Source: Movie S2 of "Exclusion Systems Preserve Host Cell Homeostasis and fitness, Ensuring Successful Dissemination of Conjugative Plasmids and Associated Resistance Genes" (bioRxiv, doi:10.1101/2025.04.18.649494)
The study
Exclusion systems make a cell that already carries a conjugative plasmid a poor recipient for another copy. The authors delete the exclusion genes traS and traT from the F plasmid of Escherichia coli and study plasmid transfer and host cell physiology by live-cell microscopy.

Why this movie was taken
To compare clonal populations growing in a microfluidic chamber at 37°C, with and without conjugation blocked. Phase contrast, no fluorescent marker. Four panels side by side, left to right ("d" in the labels means deletion): FdtraST; FdtraST + SDS (SDS depolymerises the conjugative pilus); FdtraIST (also lacks the relaxase TraI, needed to process and transfer plasmid DNA); FdtraAST (also lacks the pilin TraA, needed to form the pilus). The printed clock runs from 0 to 240 min over 13 frames, so about 20 min apart if evenly spaced. Scale bar 10 µm. The regularly spaced square or cross-shaped objects are not explained in the paper. The fourth panel has no image in the last frame.

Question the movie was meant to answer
How do cell shape, cell integrity and population growth compare over time among the four conditions?

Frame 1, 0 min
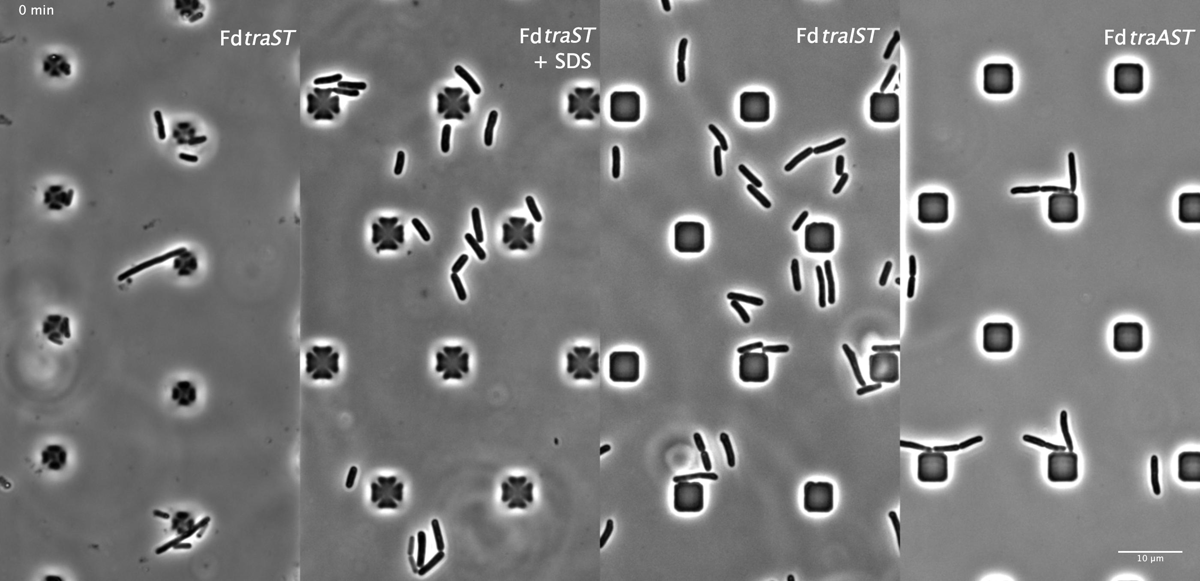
Each chamber holds a clonal E. coli population in which every cell carries F, but only FdtraST keeps the full transfer machinery without exclusion. An F donor normally extends a pilus of TraA, retracts it to draw a partner close, and lets TraI nick the plasmid and pass one strand through the type IV secretion channel. From other work, the outer-membrane lipoprotein TraT reduces plasmid entry at the surface and inner-membrane TraS gives the stronger entry block, so plasmid-bearing sisters rarely mate [PMC11733297]. Without both, sisters can become one another's recipients, and repeated transfer could damage the envelope or trigger the SOS response [PMC13717191]. The controls divide the pathway: SDS or loss of TraA removes the pilus, whereas loss of TraI should stop DNA transfer but spare pilus-mediated contact.

The populations start sparse, with room to grow. Most cells under SDS and in the traI and traA mutants are phase-dark rods of a few micrometres, so their cytoplasm is dense and their envelopes look intact; constrictions and end-to-end pairs indicate division. One thin, pale pair under SDS already looks damaged or dead. FdtraST has fewer cells: short rods by the upper pillar, two smooth cells of roughly 10-12 µm, perhaps an early division delay, and small rod-shaped bodies by the lower pillar. That sample is small and starting densities differ, so growth must be judged within each panel.

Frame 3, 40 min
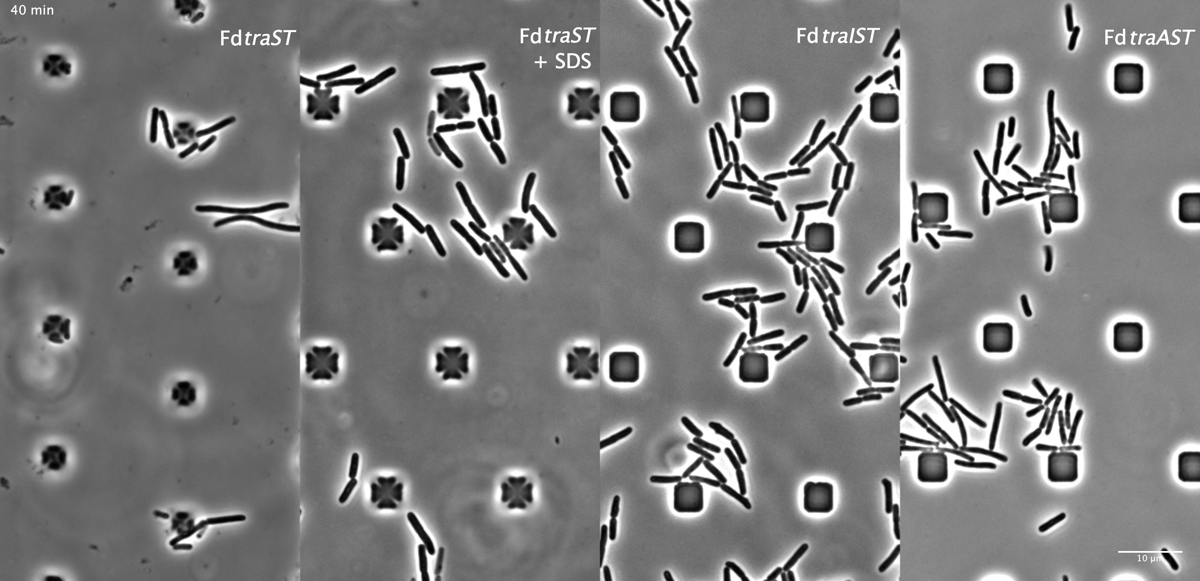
Blocking conjugation leaves division keeping pace with growth in most cells, whereas FdtraST cells elongate more than they divide. The traI and traA mutants nearly triple the area their cells cover, a doubling time of about 27 min, and form clusters of mostly short, phase-dark rods, many constricted or paired end to end. One traA rod or pair of about 13 µm shows that long cells can occur without a pilus. The SDS population doubles its area. A few thin, pale rods, including an end-to-end pair first in view at 20 min, keep their length while dark neighbours grow beside them in the same focus, so they are probably dead or leaky cells.

FdtraST cells do divide: where a 12 µm filament lay at the start, two rods of about 9-10 µm meet end to end at 20 min, most likely its daughters. By 40 min they lie against each other, one 15 µm long and the other running out of view. Biomass is still being made at a normal pace, pointing to delayed septation rather than arrested growth. The small rods by the lower pillar have not grown and are not part of this population's growth. SOS-induced SulA blocking FtsZ is one possible cause, untested here. The healthy traI mutant tentatively favours DNA transfer over pilus contact alone.

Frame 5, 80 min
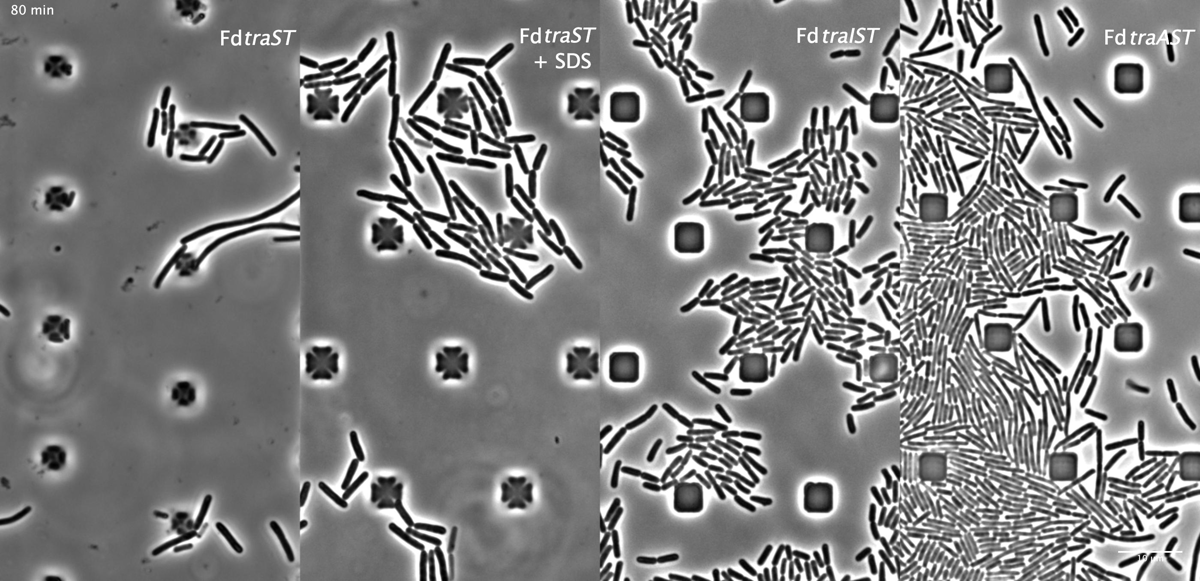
FdtraST cells keep making biomass, but their division is now clearly uneven. One of the two long neighbours reaches about 23 µm at 60 min with both ends in view and no constriction; if it is the 15 µm cell of 40 min, its mass doubles in about half an hour. By 80 min both run out of view as gently curved filaments, and a rod of about 8 µm has apparently separated from the near end of one beside the pillar. In the lower group two rods become four of about 5-8 µm, and the upper cluster also gains rods, so the delay is not universal. The filaments stay phase-dark, showing no obvious lysis. Variable mating or DNA damage could explain this mix, but neither is measured.

SDS-treated cells more than double, most of them dark and separating into rods, some longer than those of the traI mutant. The pale pair by the upper pillar stays about 3-4 µm per cell and fades until barely visible, as dead cells losing their contents would. The traI mutant roughly doubles or more as short rods, further weakening pilus presence alone as the cause of filamentation.

The traA mutant packs into aligned, jostling monolayers. A dense mass occupies one side at 60 min and advances across the field, so most of the increase was pushed or carried in, not born here. One smooth traA cell of at least 15 µm at 60 min shows that occasional filaments arise without a pilus. The packed cells' paleness probably reflects phase contrast in dense layers; a few isolated pale or blurred rods could be damaged or moving.

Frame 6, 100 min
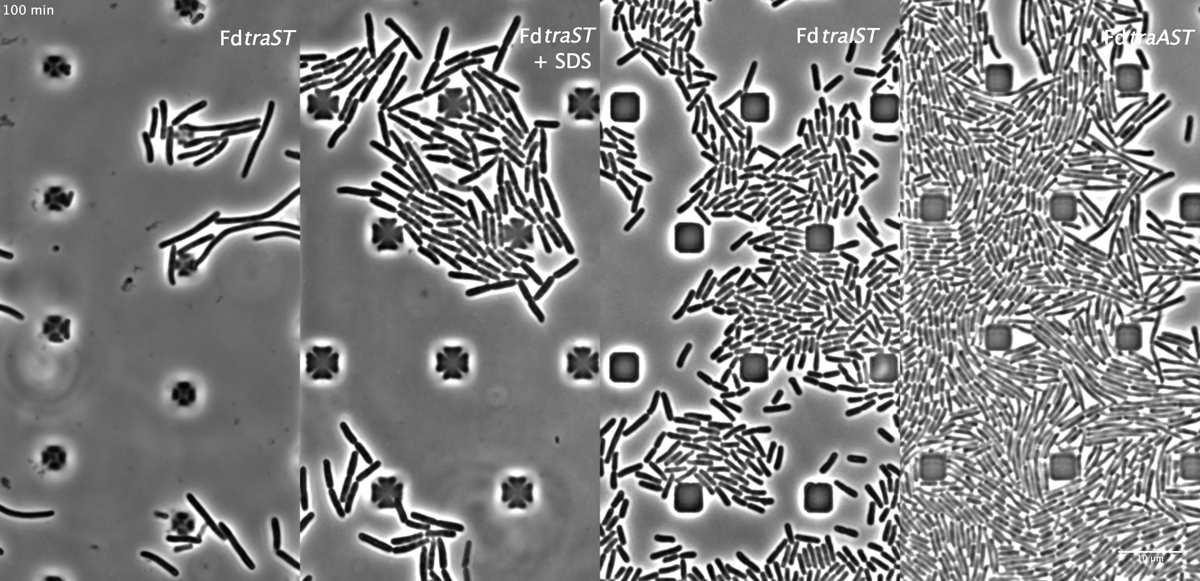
FdtraST filaments still divide: near the pillar, the two long neighbours now end in several separate rods, while their remaining lengths still run out of view. This fits delayed septation rather than a permanent block. From other work, filamentous E. coli often resumes division near its ends, but I cannot match each rod to a parent here. The upper cluster gains only a few cells while several lengthen. In the lower group, two rods of about 6 µm that lay apart at 80 min now overlap at their tips and are about 9 µm each, so both have grown by half in 20 min without dividing. The growing cells stay phase-dark, so elongation has not yet cost them visible envelope integrity.

The SDS population grows by roughly 40% and most cells stay dark, though a pale rod persists at the edge of the lower cluster. Its rods are still longer than those of the traI mutant; SDS stress or incomplete pilus removal could explain this. The traI mutant's clusters expand and merge as short rods. The traA mutant spreads into almost all its open space, its cells aligning around pillars; exposed front cells remain dark, supporting packing as the cause of interior paleness. Its crowding now limits growth comparisons.

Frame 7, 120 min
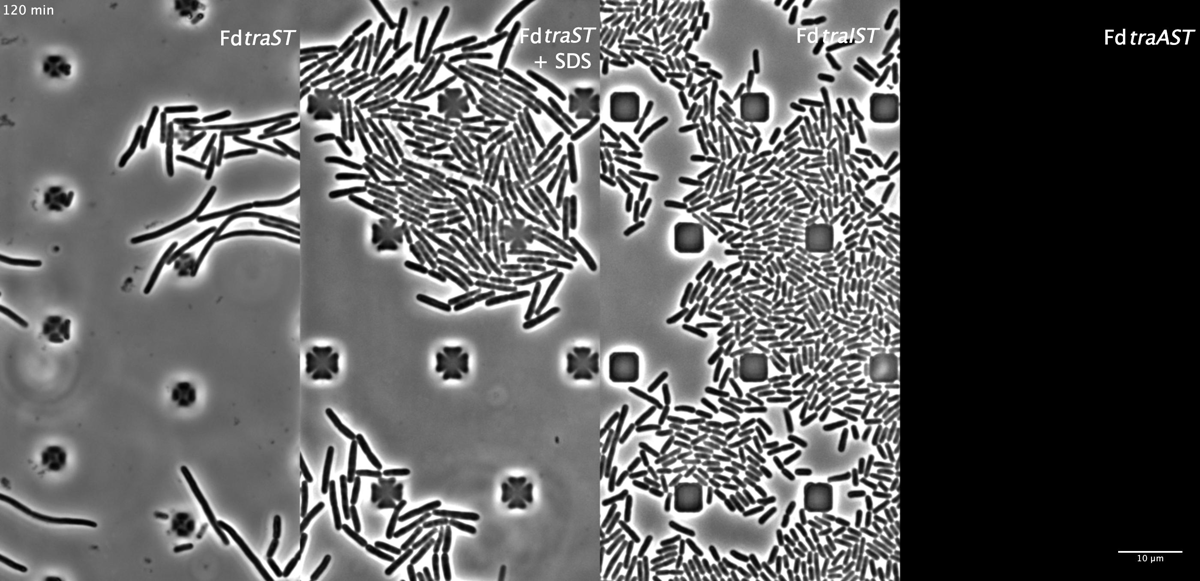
FdtraST cells are still converting growth mainly into length, with division lagging but not stopped. Around the middle pillar, the rods that ended the long filaments have themselves lengthened, forming several curved, nearly parallel cells that run out of view. In the lower group, the two overlapping rods grow on: one goes from about 9 to 14 µm and the other now leaves the view, neither visibly dividing. Shorter rods near them and in the upper cluster show that neighbours differ in how well they divide. Two rods of about 3 µm stuck beside the lower pillar are a different case: they have neither grown nor divided since the start, so they are probably dead or dormant cells, or debris. Renewed elongation of the daughters suggests the cause of the delay is still present or recurring, as repeated mating would allow, though neither transfer nor SOS is seen here. More long cells also enter from outside the view. The growing cells stay phase-dark, without clear lysis.

Since the start, the area covered by dark cells has risen about eight- to ninefold in both FdtraST and SDS panels, so FdtraST seems not to make biomass more slowly, although traffic across the view blurs this. The traI mutant's clusters fuse further, as shorter rods than under SDS. Both pale in their crowded interiors but stay dark at their edges, supporting packing rather than damage. The traA mutant's image is already missing, so its fate after 100 min is unknown.

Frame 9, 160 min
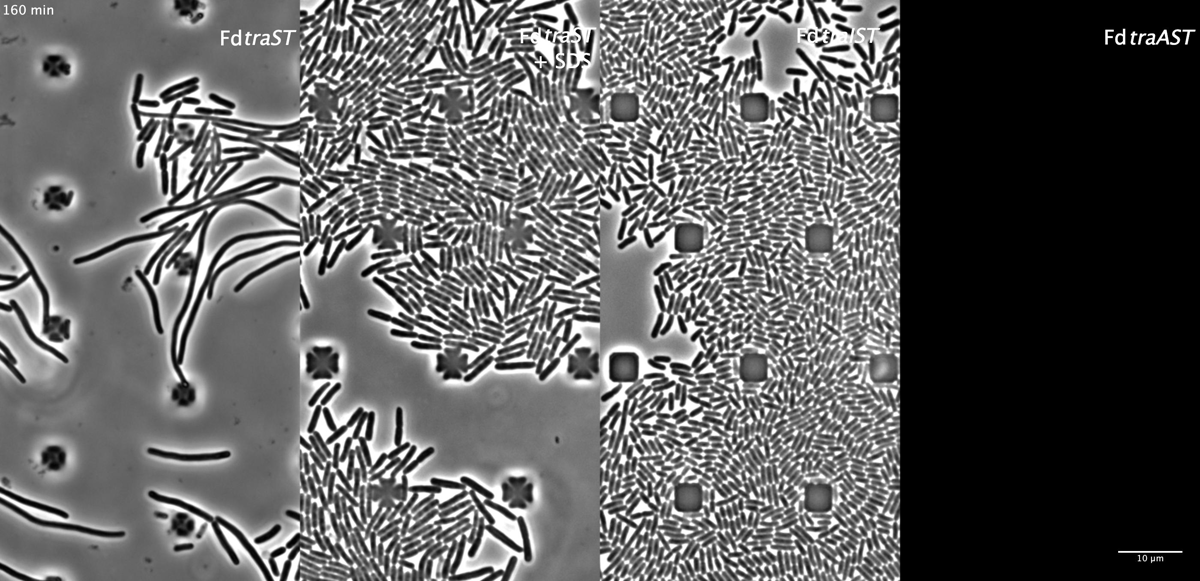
FdtraST cells keep growing in length with division still lagging. A solitary cell that came into the open space by 140 min lengthens from about 9 to 13 µm in the next 20 min without any constriction. If it is the same cell, its mass would double in about 35-40 min, so septation is limiting, not biosynthesis. Filaments from the middle group now bend down to the next pillar, with over 25 µm visible along the longer paths, and others push in from the far side. Short rods persist in the upper cluster, so the unevenness remains. I see no clear lysis.

SDS-treated cells divide faster than they elongate: in the lower cluster, rods of around 7 µm at 120 min give way to rods nearer 4-6 µm, even at its open edge. This weakens constant SDS stress as the cause of their earlier length. Recovery from mating before pilus loss is possible, as is size reduction from crowding. The traI mutant fills nearly all its space with small rods, making further growth hard to measure.

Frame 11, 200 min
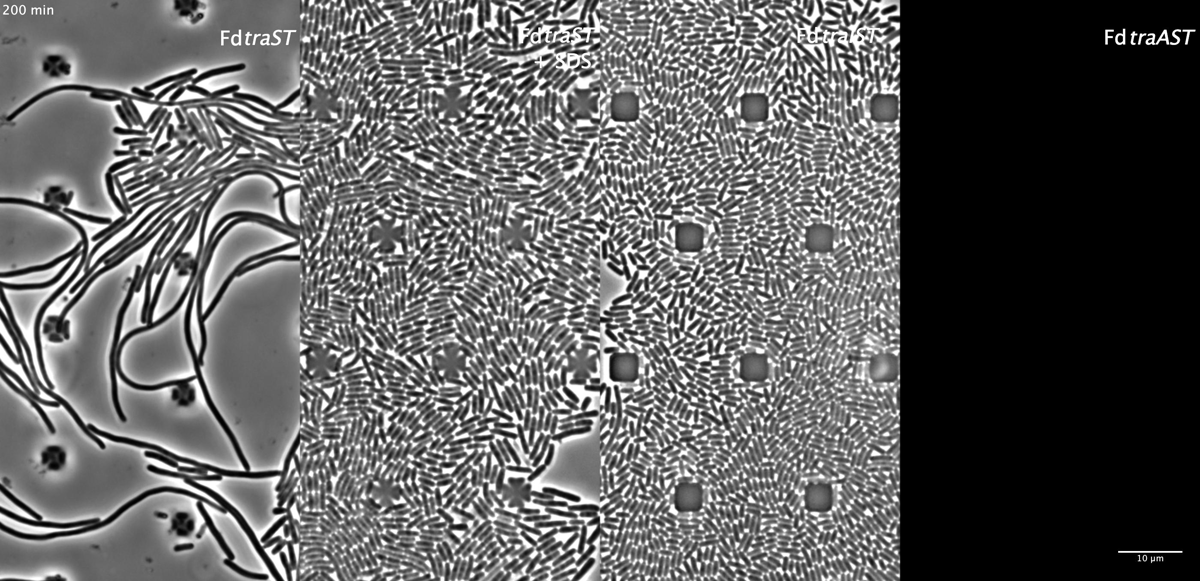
FdtraST cells go on growing without keeping pace in division. A separate cell beside the middle group lengthens from about 11 to 17 µm in 20 min, then to 20 µm or more by 200 min. The solitary cell goes from about 13 to 21 µm by 180 min, still without a constriction, and may be the roughly 30 µm filament there now, though contact with neighbours makes its identity uncertain; if so, it has kept doubling about every 35 min. A filament whose end lies near the lower pillar bows into a wide loop, probably because its sides keep inserting wall while its tip is hindered. Short rods still accumulate in the upper cluster, so some septation continues. I see no clear lysis.

The SDS clusters meet and close most of the gap, and the traI mutant is nearly confluent. A few pale bodies lie in the narrowing SDS gap at 180 min, either dead cells or cells out of focus. Both populations stay short despite tighter packing, so contact or crowding alone does not cause filamentation. SDS rods are now about 3 µm inside but longer beside the remaining gap, favouring crowding, perhaps through nutrient limitation, as one cause of their shortening.

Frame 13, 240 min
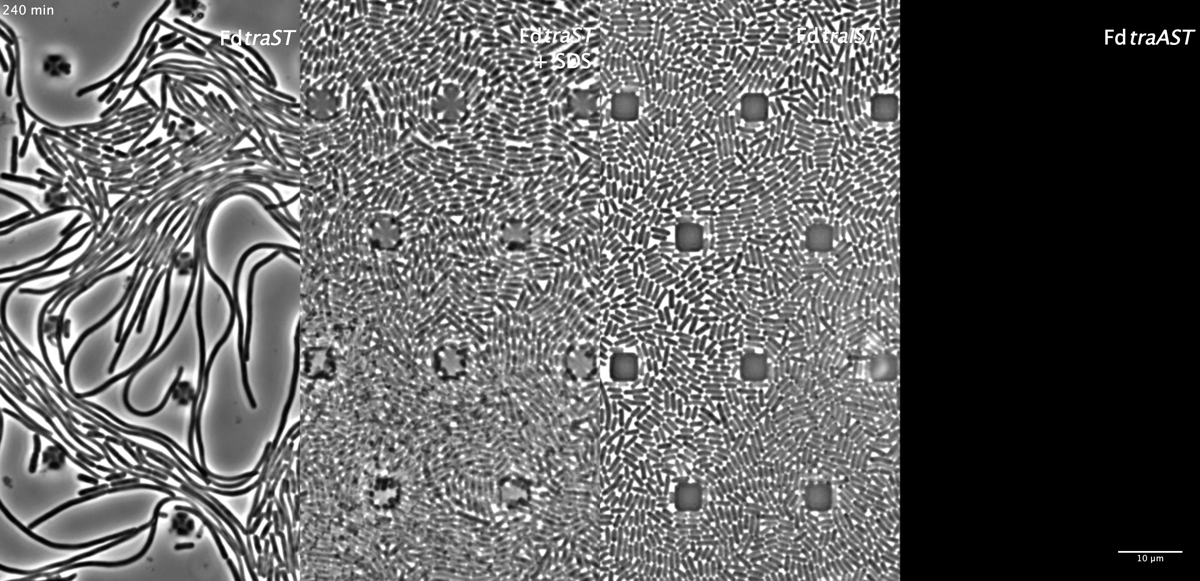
FdtraST cells end the recording still growing, with division lagging. Filaments with 30 µm or more visible curve through the remaining spaces. The pair beside the middle group extends about 15 µm further into view in the last 20 min, probably by growth plus pushing from cells outside. Beside the lower pillar, where a filament's tip had been held, a filament now doubles back with its free end still against the pillar and its bend pushed further out. It may be the earlier looped cell still lengthening behind a hindered tip, but crossing neighbours make its identity uncertain; either way, long cells bend sharply without visible breakage. The upper cluster gains rods, many only a few micrometres long, so some lineages still divide well. Exposed filaments stay phase-dark, without clear lysis; DNA transfer and SOS remain unmeasured.

The SDS and traI-mutant populations close their last gaps as short rods. Resolution fades in the SDS population's lower half as nearby pillars also change contrast, suggesting stacking or defocus and leaving lysis there unjudgeable. The traI comparison still favours DNA transfer or processing over pilus contact alone, while confluence prevents final growth rates being compared.

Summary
The F conjugation machinery uses a TraA pilus to bring cells together and TraI to process and transfer DNA. Exclusion by TraS and TraT normally keeps plasmid-bearing sisters from mating. Without it, FdtraST cells keep making biomass but septate too rarely. Cells of about 10-12 µm are present at 0 min, one reaches about 23 µm at 60 min, curved filaments run out of view by 80 min, and filaments of 30 µm or more weave between the pillars by 240 min. Division is delayed rather than abolished: a filament apparently yields two daughters by 20 min, filament ends release rods at 80-100 min, those rods lengthen again by 120 min, and short dividing cells persist throughout. Where conjugation is blocked, division mostly keeps pace with growth. The traI mutant forms clusters of short rods and is nearly confluent by 200 min. The SDS population holds somewhat longer rods at 80-120 min, then shortens and fills its space by 240 min. The traA mutant is densely packed by 80-100 min, largely by cells entering from one side at 60 min, and has no image from 120 min. Repeated transfer between sisters probably drives the filamentation, perhaps through SOS or envelope damage, but none of these was measured. In a related F plasmid, redundant transfer among donors raised SOS, and loss of traI or traA removed that rise [PMC8406263].

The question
The movie answers cell shape clearly: FdtraST cells filament unevenly, while SDS-treated, traI and traA cells stay mostly short rods (80, 120, 160 and 240 min; traA only to 100 min). The exceptions are rare, such as a traA cell of at least 15 µm at 60 min. Because removing either the pilus or TraI prevents most filamentation, DNA transfer is a better explanation than pilus contact or DNA nicking alone, though TraI loss may also stop the protein transfer that depends on relaxosome docking [PMC8406263].

Integrity is only partly answered. Growing FdtraST cells stay phase-dark, with no clear lysis, but two rods by their lower pillar never grow in 240 min. The SDS population contains a few pale, non-growing cells at 0-100 min, one pair fading almost to nothing by 80 min, so it is not wholly intact. Phase contrast cannot show subtle leakage, and defocus or stacking hides the lower SDS cells at 240 min.

Growth is also partly answered. FdtraST ends with more open space, but it started with about a third of the SDS panel's cell area, and both rise about eight- to ninefold by 120 min. The defect is therefore in division more than in biomass. The traI mutant starts faster, nearly tripling in 40 min while SDS doubles. Cell movement across the view and confluence limit these comparisons. Without a wild-type F panel, the effect of deleting traST is not isolated.

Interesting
First, neighbouring FdtraST cells differ greatly in division, with short rods beside filaments at 160-240 min. Each cell's mating history could set its degree of stress, or suppressor mutants could be arising. I am confident of the variation, not the cause. Lineage tracking with a transfer reporter and an SOS reporter, plus sequencing of short-cell lineages, would test this.

Second, a solitary FdtraST cell lengthened from about 9 to 13 µm between 140 and 160 min and to about 21 µm by 180 min, apart from neighbours until another filament reached it at 180 min. It never visibly constricted. The division block may outlast mating contact, through unrepaired DNA or lingering SulA. Confidence is moderate, because its earlier contacts are unknown. Isolating filaments, or adding SDS midway and timing division, would test it; deleting sulA would test the mechanism.

Third, SDS-treated rods were longer than traI-mutant rods at 80-120 min, then shortened, and a few pale cells stood among them. This could be recovery from earlier mating, SDS stress or crowding. Confidence in the shortening is good, in its cause low. Adding SDS to the traI mutant, under constant medium flow and with a viability dye, would separate these.

